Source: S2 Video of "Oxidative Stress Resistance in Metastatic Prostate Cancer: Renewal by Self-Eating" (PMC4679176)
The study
The authors treat cultured human PC-3 prostate cancer cells (from a bone metastasis, no functional p53) with plumbagin, a compound that generates reactive oxygen species, and follow the cells for 48 h by time-lapse microscopy, flow cytometry and gene expression.

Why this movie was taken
It is a cropped detail from the time-lapse of cells in 2 µM plumbagin, with imaging begun immediately after treatment. It is label-free quantitative phase imaging on a Tescan Q-PHASE holographic microscope with 10x/0.30 objectives. There are no stains: grey level reports dry mass density, from -0.6 (white) to 3.9 pg/µm² (black), so darker means more mass per area. The movie opens with a title card, then shows a single panel. Scale bar 30 µm. The printed clock reads 19:42 in the last frame, presumably hours:minutes; the frame interval is not stated. Arrows added by the authors may mark cells.

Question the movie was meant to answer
How do neighbouring plumbagin-treated cells behave towards each other over time, and what happens to the shape, internal appearance and fate of each?

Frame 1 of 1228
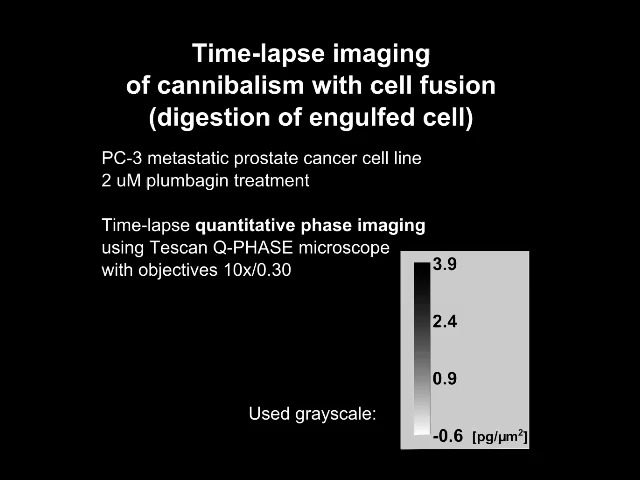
PC-3 cells are adherent prostate carcinoma cells from a bone metastasis. They normally spread on the substrate through integrin adhesions, crawl with actin-driven protrusions, and round up to divide. Without functional p53, they lack one main route from damage to arrest or apoptosis. Plumbagin, a naphthoquinone, redox-cycles and depletes glutathione in other systems, so 2 µM should burden these cells with reactive oxygen species, which they would probably counter with NRF2-driven antioxidant genes and autophagy.

The experiment asks whether stressed neighbours merely touch, or whether one takes in another. In other carcinoma cells, entosis uses cadherin junctions and Rho-driven contraction of the inner cell, whereas cannibalism resembles phagocytosis by the outer cell; either can end in lysosomal digestion, release or survival of the inner cell. True fusion instead joins membranes and mixes cytoplasm.

No cells are visible yet, so their starting state is unknown. The title card offers the authors' reading, "cannibalism with cell fusion (digestion of engulfed cell)", which the movie must support. Because the scale reports dry mass per area, rounding or overlap will darken a cell without any synthesis, fluid-filled vacuoles should look paler, and digestion should erase the inner cell's dense outline.

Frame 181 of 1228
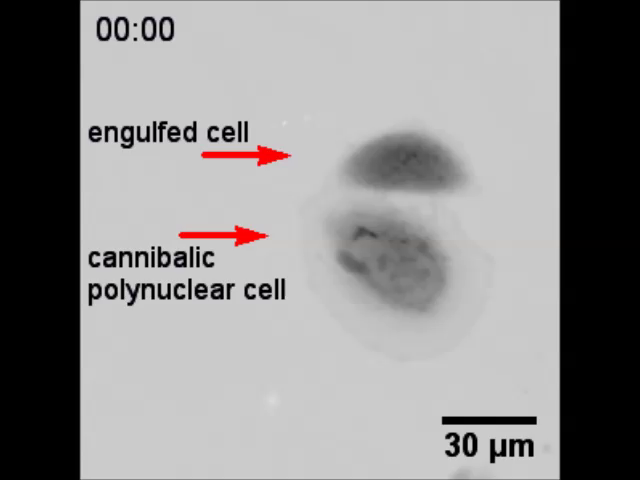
The two PC-3 cells start as separate neighbours: nothing is engulfed yet, so the label "engulfed cell" names a later fate. The future host is well spread, with a thin lamella about 60 µm across surrounding a thicker cell body. That shape implies working adhesions and an actin-driven margin. Its partner is compact, and its higher mass per area probably reflects greater thickness rather than extra material. It sits as a dome whose flat side faces the host across a pale strip. That strip is not bare substrate: it carries about twice the mass per area of the host's outer lamella, and the lamella runs up to the partner's base. The two margins therefore probably already meet or overlap, although a cadherin junction is not established.

Dense patches inside the host may be nucleoli, folded nuclear envelope or clustered organelles. I cannot count nuclei, so "polynuclear" remains the authors' reading. If 00:00 marks the start of treatment, any multinucleation predates plumbagin, perhaps through failed cytokinesis or earlier fusion. The partner's compactness could reflect weak spreading or contraction, but a single time point cannot separate these. Neither cell shows obvious blebbing or fragmentation.

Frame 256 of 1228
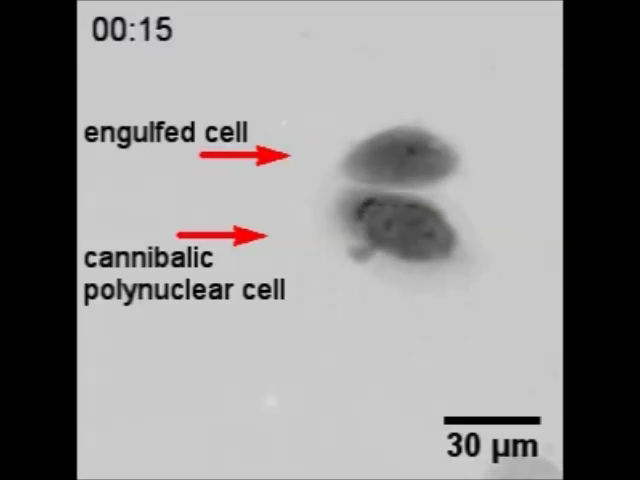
Within 15 minutes, the host pulls in its spread margin and draws its body against the partner. The far edge of its lamella retreats by roughly 20 µm, and the cell body becomes shorter and denser. The pair's summed dry mass stays within a few percent, so this darkening is the same material packed into a thicker shape, not new mass. It is too fast for a transcriptional response. Probably Rho/ROCK-driven myosin contraction and adhesion release outpace actin protrusion. Oxidants could trigger that, but so could handling during treatment or ordinary rear retraction, and no untreated cell is shown here for comparison.

The partner's flat side becomes convex, and the pale strip closes along half its length while a thin wedge remains beside the other half. The thick parts of the two cells now touch or overlap there, but each keeps its own outline, so this is close contact rather than engulfment or fusion. A knob now projects from the host where a dense patch lay earlier, so it may be that material exposed as the margin withdrew rather than a new bleb. Dense granules line the host's side facing the partner; they could be vesicles or lipid droplets, but their identity is unknown.

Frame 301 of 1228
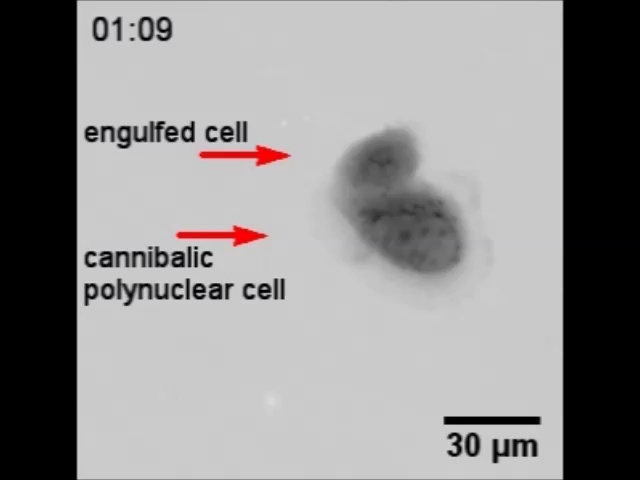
The host's contraction was brief: ruffles return by 00:22, and by about 00:33 a lamella 10–13 µm wide rings it again, while its paler body fits the same mass lying flatter. Actin-driven protrusion has probably overtaken myosin contraction, so these cells are stressed at most, not failing. The side knob merges back by 00:43, which argues against a shed fragment.

Meanwhile the last pale gap in the middle closes by 00:18, leaving the cells joined along one side with an open wedge at the other. Thin margins have probably overlapped; junctions or fusion would look alike in this projected mass. From 00:33 to 00:58 the partner gets paler by about 15% as it flattens a little. Then, largely in one step between 01:04 and 01:09, it narrows from about 27 to 23 µm at mid-height and darkens, widening the notch on the open side. It is contracting while held at one end, but it is not enclosed.

The host's sharp oval, about 35 µm long, contains several dense round spots resembling nucleoli. Part of what I called its body may therefore be an enlarged nucleus, with the granules clustered beside it.

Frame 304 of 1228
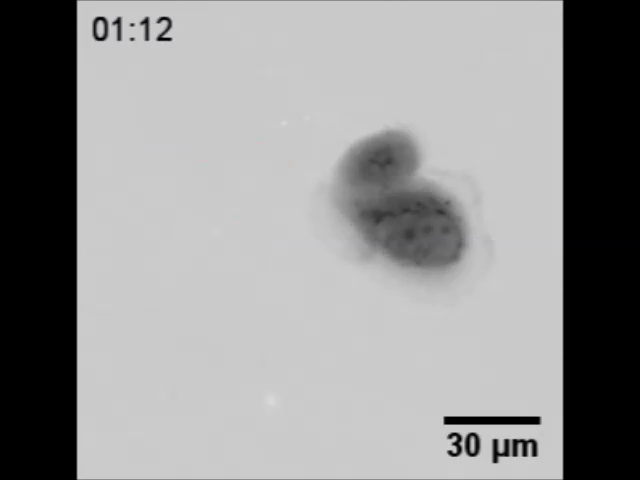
The two cells hold the same side-by-side arrangement over these three minutes, with no step toward engulfment. The partner keeps its rounded outline, its central dense cluster and the notch on one flank, and stays joined to the host along the other. The contraction that shortened it has therefore paused rather than carried it inward, as continued invasion by an entotic cell would.

The host is still mechanically active. Its dense oval draws in by about 2–3 µm on the side away from the partner, while faint curved ridges persist in the thin lamella around it. These are probably actin ruffles, with small shifts in cortical tension reshaping the body. The nucleolus-like spots keep roughly their spacing, and the granules still line the partner-facing side, which suits a nucleus being nudged within an intact cell. The cells' internal patterns remain distinct, so nothing here shows cytoplasmic mixing, although a small membrane opening would be invisible.

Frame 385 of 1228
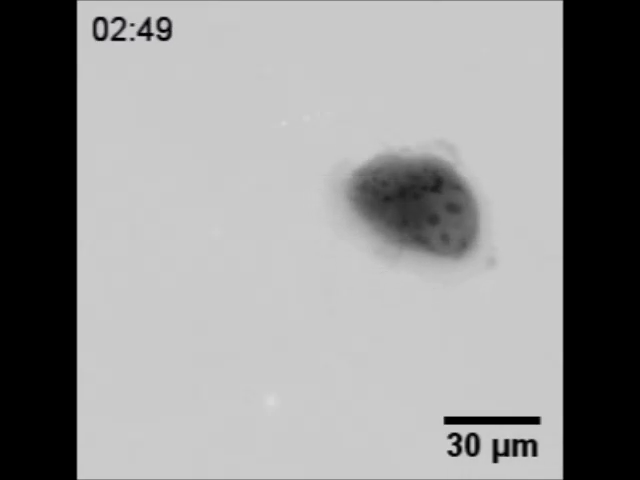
The partner loses its separate outline and its mass joins the host's body, so two cells now occupy one compact body about 41 µm long. The partner first pales and its central cluster breaks up by 01:45, so it is probably thinning or passing over, under or into the host. Its notch has filled by 02:03, only a low cone remains at 02:31, and by 02:49 that too has been drawn in. The pair's summed dry mass holds within about 3% throughout, so the partner is taken in whole: nothing measurable is shed, lost or left behind.

An entotic invader would be expected to round up, stay dense and sit in a vacuole. The partner does not do that visibly, so its own invasion is not the obvious driver. Fusion with cytoplasmic flow, a partner sliding over or under the host, and tight wrapping would all look similar in projected mass, and a close-fitting vacuole would show no pale halo. Digestion is not shown.

The side it entered is now darkest, through added mass plus contraction, since the lamella shrinks from 02:16. The host's oval keeps its nucleolus-like spots, whereas no second nucleus can be made out.

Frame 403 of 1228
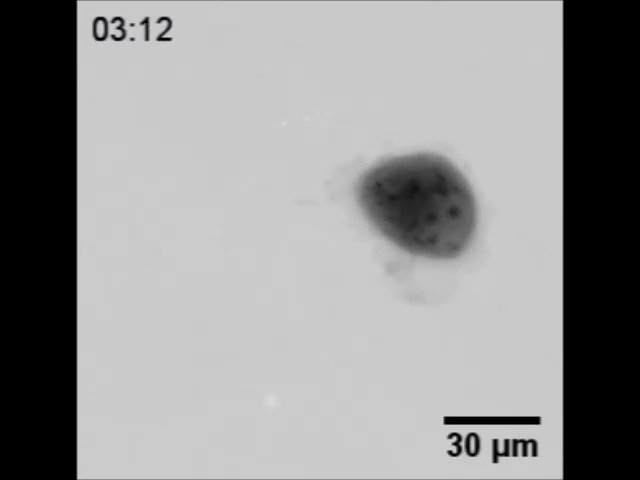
The joined body keeps rounding up as one unit while its actin cortex stays active at the rim. It shortens from about 41 to 37 µm and its outline smooths, consistent with continued cortical tension and with no partner mass re-emerging. Around it, a thin lamella spreads about 15 µm by 02:57, largely withdraws by 03:04 while a fainter veil appears on the side where the partner entered, then returns as a narrow lobe by 03:12. Such short-lived protrusions probably reflect Rac/Arp2/3-driven actin growth with weak adhesion and no settled front. The motility machinery still works, and nothing resembles apoptotic blebbing.

Between the granules and the nucleus-like oval, a smooth dense zone about 13 µm across becomes clearest near 03:04, then blurs. It could be a compacted remnant of the partner, its nucleus, or simply the thickest overlap. Without a pale vacuolar rim, it does not establish engulfment. The nucleolus-like spots shift but persist, so the host's presumed nucleus looks intact, and digestion is still not visible.

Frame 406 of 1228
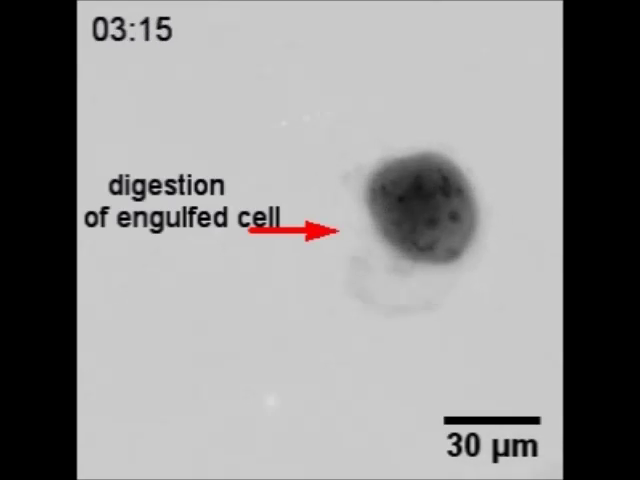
The joined body keeps tightening into a rounder dome while its margin goes on exploring. In three minutes the side where the partner entered draws in by about 3 µm, as cortical actomyosin would do, and the thin lobe widens about 10 µm around toward that same side, its faintly thickened rim probably a ruffle of newly polymerised actin. Contraction of the body and protrusion of the edge are therefore running together in a living, motile cell.

The authors now mark "digestion of engulfed cell", but nothing inside changes in a way that shows it. The dense zone, granules and nucleolus-like spots all persist, with no pale vacuole or shrinking inner body. In entosis, lysosomes fuse with the vacuole and break down the inner cell over hours, so digestion could be beginning unseen. Fused cytoplasm, or a partner lying over the host, would look much the same here. Later loss of a bounded dense remnant would be the stronger evidence.

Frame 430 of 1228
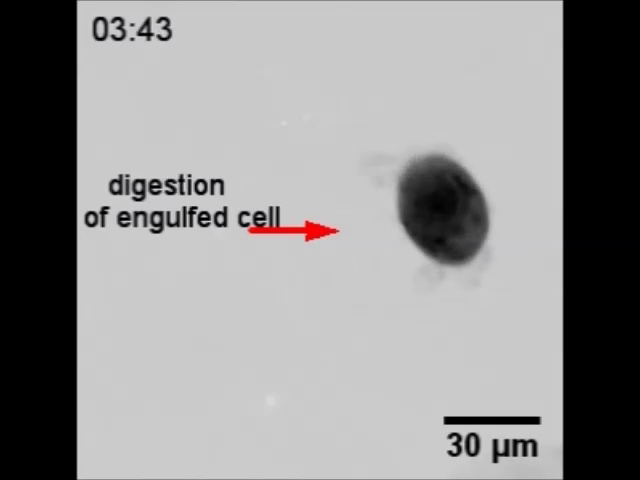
The joined body tries to extend, fails to hold the extension, and contracts into a smaller, thicker oval. By 03:25 its granule-rich side is drawn into a cone tipped by a thin looped protrusion. The cone is still extended at 03:30, shortens by 03:33 as a fresh lamella opens on a neighbouring side, and is gone by 03:40. Probably actin-driven protrusion and brief adhesion pulled cytoplasm outward, then the grip failed and cortical myosin drew it back. Small veils persist at 03:43, so the edge is still active.

The body narrows from about 35 to 27 µm while keeping its length. Its darkening fits similar mass piled higher, and gives no sign of digestion. A dense core about 12 µm across sharpens by 03:40 with curved bands beside it. An enclosed remnant or folded, crowded nuclei could produce this, but no clear vacuole surrounds it. The nucleolus-like spots, distinct until 03:33, are now partly obscured, probably by compaction and overlap rather than nuclear breakdown.

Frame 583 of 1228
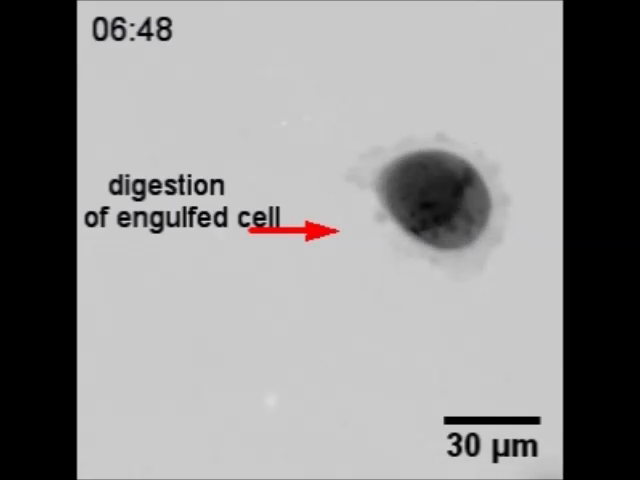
The joined cell now reveals a rounded inner compartment, the first structural support here for engulfment. At 05:18 a pale crescent about 3 by 6 µm borders the dense interior and small pale vacuole-like spots lie at the opposite edge; by 05:46 a round body about 20 µm across stands out inside a paler ring. A wrapped partner in a fluid-containing vacuole would look like this, and full mixing of the two cytoplasms would not be expected to leave such a boundary. A large nucleus with nucleoli is less likely, because the spots I take for the host's nucleoli stay in a separate paler zone beside the round body, but it remains possible.

The cell spreads from about 27 to 35 µm wide and pales by 05:46, so flattening probably helped expose this body. By 06:15 the cell darkens again, the ring is lost, and dense material abuts the paler, spotted zone, an arrangement that persists at 06:48. The pair's summed dry mass is still within a few percent of its value at joining, so these changes in darkness are reshaping, not loss. Recompaction can hide a boundary, so this does not establish digestion or membrane breakdown. Ruffling lamella now surrounds much of the margin, so the host is still motile and adherent.

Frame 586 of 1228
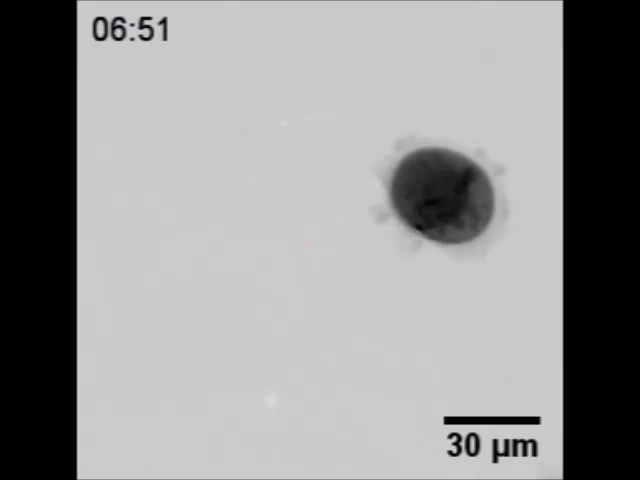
The joined cell pulls in the side away from its paler, spotted region and becomes rounder within about three minutes. The pointed end there withdraws by about 4 µm and the body shortens from roughly 35 to 32 µm, probably because cortical myosin contracts as local adhesions let go. The lamella retracts with it, most clearly on that same side, leaving a narrower fringe with low-mass knobs 3 to 5 µm across. These could be ruffles, small blebs or tags of retracting membrane. The body's smooth, intact outline does not suggest apoptotic fragmentation.

Inside, the dense mass, its dark edge and the neighbouring paler, spotted region keep their arrangement, so the contents move with the cell rather than visibly breaking down. The authors' digestion label ends here, but no matching internal endpoint appears. A vacuole holding the partner, a partly digested remnant and a large or multiple nucleus after fusion all remain possible.

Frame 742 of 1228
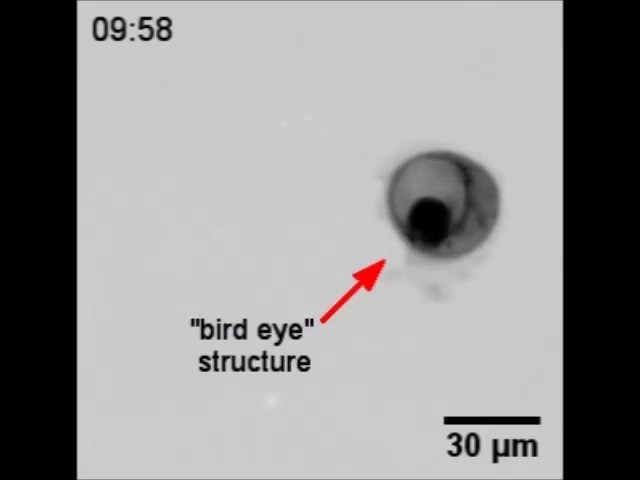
The joined cell now has a clear cell-in-cell form: a fluid-rich compartment about 24 µm across holds a compact dense body, while the surrounding cytoplasm is pushed into a thin rim and a crescent. Until about 09:04 the inner material loosens into a granular, rounded mass with a paler edge. Then, between 09:12 and 09:25, it collapses into a near-black sphere of about 13 µm as the space around it clears.

A collapse within about 13 minutes suggests death of the partner, shrinking away from the vacuole wall as water leaves it, with lysosomal attack possibly contributing. The whole cell's dry mass shows no clear drop across it, so the material is condensed rather than released, although the black limit of the scale hides some of it. Between 09:25 and 09:58 the sphere crosses the compartment by about 12 µm, so it is probably loose in fluid. This strongly favours engulfment over complete fusion. Pyknosis of a nucleus beside a swollen vacuole is less likely but possible.

The paler zone with nucleolus-like spots has stayed on one side since the cells joined, and it now forms the crescent, so the host's nucleus probably lies there. Continued lamellar protrusion suggests the host is still alive.

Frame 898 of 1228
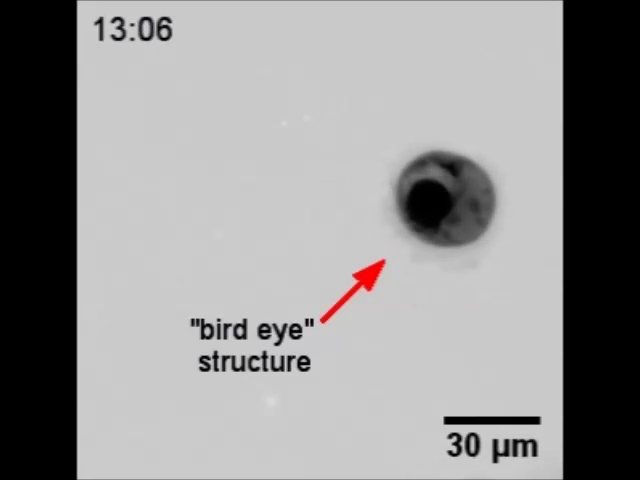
The host drains the compartment around its dead-looking partner, while the dense remnant itself does not shrink. The fluid space is steady behind a nearly straight, dense wall until about 11:00, loses about a quarter of its area by 12:01 and more than half by 12:37, and by 13:06 only a narrow pale crescent remains. The whole cell rounds and its projected area falls by about 15%, so net water loss is likely. In adherent MCF7 cells the entotic vacuole also shrinks in the final stage, with remnants still inside and after the host has rounded [PMC5624876]. Membrane retrieval from the vacuole could do this here, as could ion-driven water export or leakage.

The remnant stays near-black, and its black area even grows by about 10%, to some 13–14 µm across, so its bulk digestion is not visible. It sits against the compartment wall for hours, so its freedom to move fits only the first half hour; it is probably lodged.

The host's crescent broadens and shows several dense patches, probably nucleoli, which supports its nucleus lying there. Thin protrusions extend about 10 µm and withdraw by 12:33, so the host still looks alive.

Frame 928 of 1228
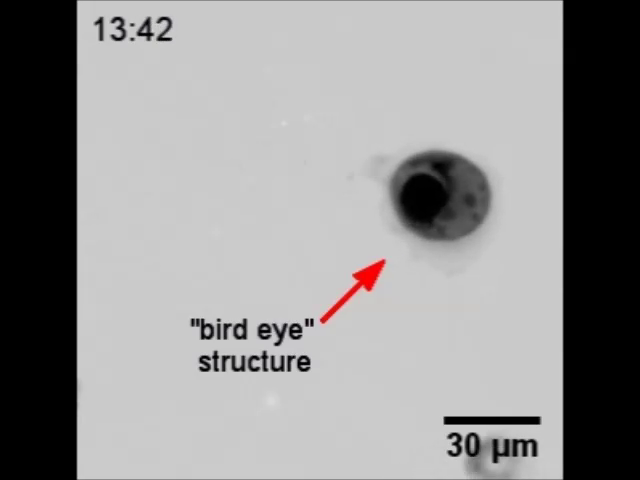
The host keeps reclaiming the fluid space around its engulfed partner, now more slowly, while the dense remnant stays whole. The pale crescent narrows from about 5 to 2–3 µm at its widest, so the compartment membrane now fits closely around the remnant. Water export or membrane retrieval could do this. The host's own body is only slightly flattened, from about 30 to 28 µm in one direction, so the earlier whole-cell shrinkage has nearly levelled off.

The remnant remains about 14–15 µm across. Because it sits at the dark end of the mass scale, enzymes could be thinning its contents unseen, but nothing shows bulk digestion.

The host's presumed nucleus stays steady, with several nucleolus-like spots holding their arrangement. Faint veils reach 8–10 µm from the margin, one appearing by 13:13, largely withdrawing by 13:16 and partly returning. Actin protrusion therefore continues, and the host shows no blebbing or fragmentation despite its load.

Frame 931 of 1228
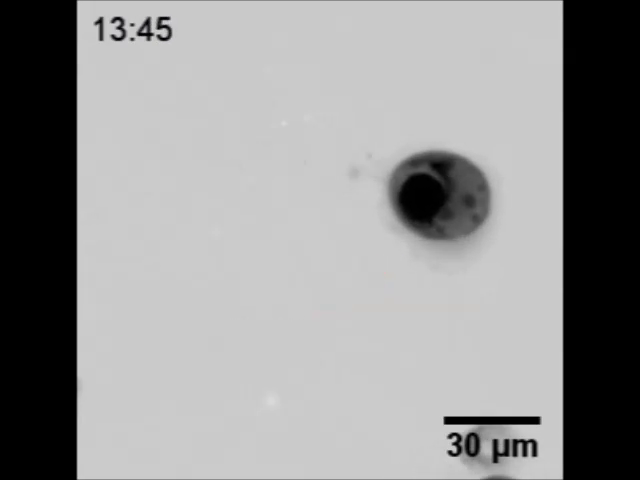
The cell-in-cell arrangement holds over these three minutes, while the host keeps remodelling its edge. The dense remnant stays about 14–15 µm across behind its narrow pale crescent, and the host's nucleolus-like spots keep their positions, so neither bulk digestion nor release of the partner is visible. The authors' "bird eye" label, now gone, matches the cell-in-cell pattern described in tumours as bird's eye or signet-ring cells [PMC6901391], in which the host's nucleus is pushed aside. That name describes form and does not distinguish entosis from cannibalism.

On the remnant's side, the host's faint veil thins and draws back by several micrometres, and the lamella on an adjacent side also draws in slightly. Local actin turnover and adhesion release therefore continue without blebbing of the main body. Two small specks lie just beyond the withdrawn veil, but a similar speck was drifting there unattached minutes earlier, so they are more likely floating fragments than the tip of a retracting protrusion.

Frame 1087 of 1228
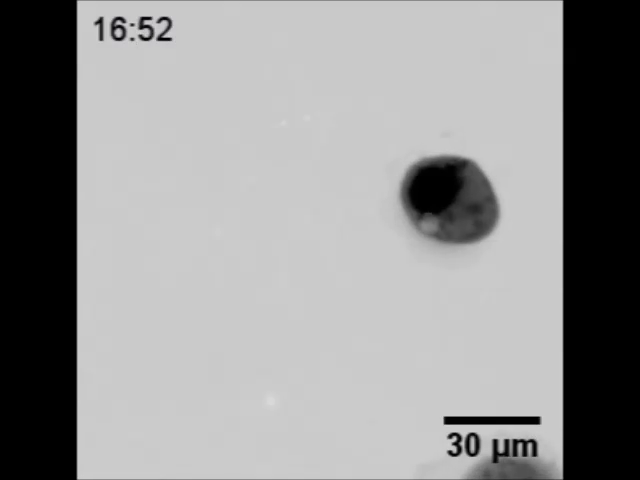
The host finishes closing the fluid space around its engulfed partner: the last pale crescent is gone by 14:18, so the vacuole membrane probably now hugs the remnant. As it closes, the host's projected area falls by about another 10%, and the near-black region grows from roughly 14 to 15–16 µm in mean diameter because it becomes continuous with an adjacent dense patch. It then stays about 17 by 14 µm until 16:52, growing more wedge-shaped. Bulk digestion remains unseen, although loss within the saturated black would be hidden.

Meanwhile the host shifts mass between body and margin. Around 15:52 its body narrows to about 24 µm beside a thickened apron, then expands back over it to about 30 µm, probably as actin-driven spreading gives way to contraction.

A pale sphere, 4–5 µm wide, becomes visible in that margin by 14:33, about 15 minutes after the crescent closes. It stays nearly fixed as the body shifts, and lies within the host's outline, beside the remnant, by 16:28. It is paler than the cytoplasm around it but never paler than bare substrate, as a fluid-filled vacuole within the thin margin would be; it could hold exported water or medium taken up by macropinocytosis. An external low-density particle overrun by the host remains possible. The nucleolus-like spots persist but blur as the host reshapes.

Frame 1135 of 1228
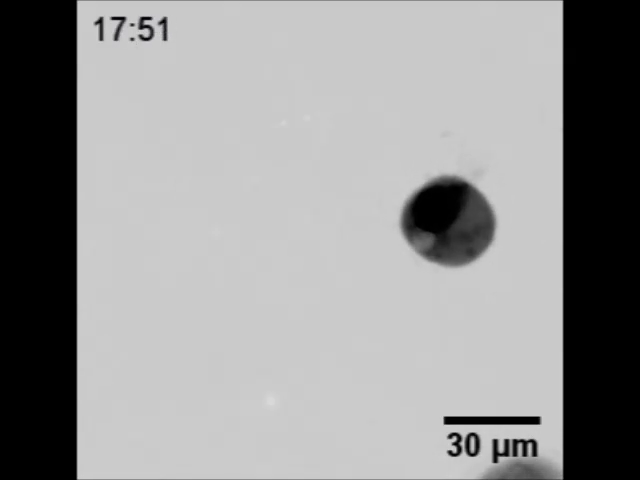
The host rounds up and slides as a unit about 6 µm toward the side where its lamella had spread, carrying its engulfed load with it. The veil on that side thins and has nearly gone by 17:40, a brief pointed flank beside the remnant is drawn in by 17:51, and faint wisps are left at the trailing edge. Cortical myosin probably shortens the host while rear adhesions let go. This could be slow crawling or the start of detachment, but the smooth outline shows no blebbing.

The pale sphere now travels with the body and keeps its place beside the remnant. That favours an internal vacuole and weakens the external-particle reading. It also turns greyer, either gaining solute or lying under more cytoplasm as the host thickens.

The remnant and its adjacent dense patch now form one wedge about 18 µm long, with a nearly straight edge against the host. This suggests compression or overlap rather than digestion. The nucleolus-like spots are fainter, probably from rounding, although a nuclear change cannot be excluded.

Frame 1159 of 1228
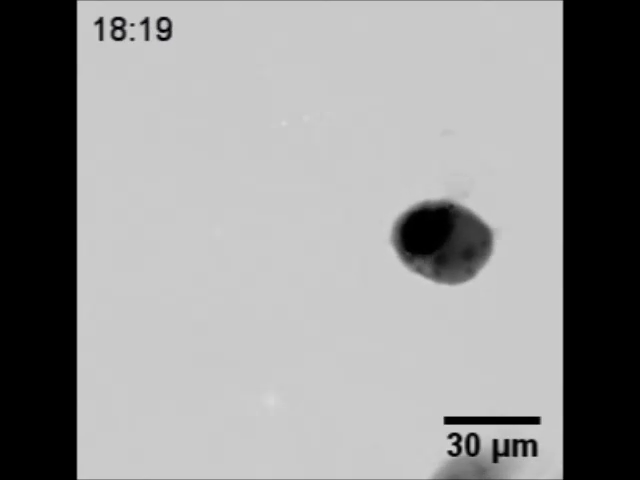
The host keeps crawling with its engulfed load, moving another 6–7 µm away from the wisps at its rear. Its outline changes from nearly round to a more angular oval. A short process appears on one side flank at 18:04 and is withdrawn by 18:16, and a smaller one shows on the opposite flank at 18:19. Continued travel with shape change favours slow contractile crawling over detachment, although no process points along the path.

The pale sphere stays single until 18:04, then by 18:09 its outline breaks up, leaving a granular patch with small pale spots by 18:19. If it was a vacuole, it probably divided into smaller vesicles or lost fluid; granules moving across it could look similar. This could be endolysosomal processing, but the movie cannot identify that compartment.

The dense remnant loses its wedge shape and becomes a smoother oval about 17 by 13 µm, with the same black area to within about 5%, so there is no sign of loss. Meanwhile, two or three nucleolus-like spots become distinct again, so their earlier fading was probably due to rounding, not nuclear breakdown.

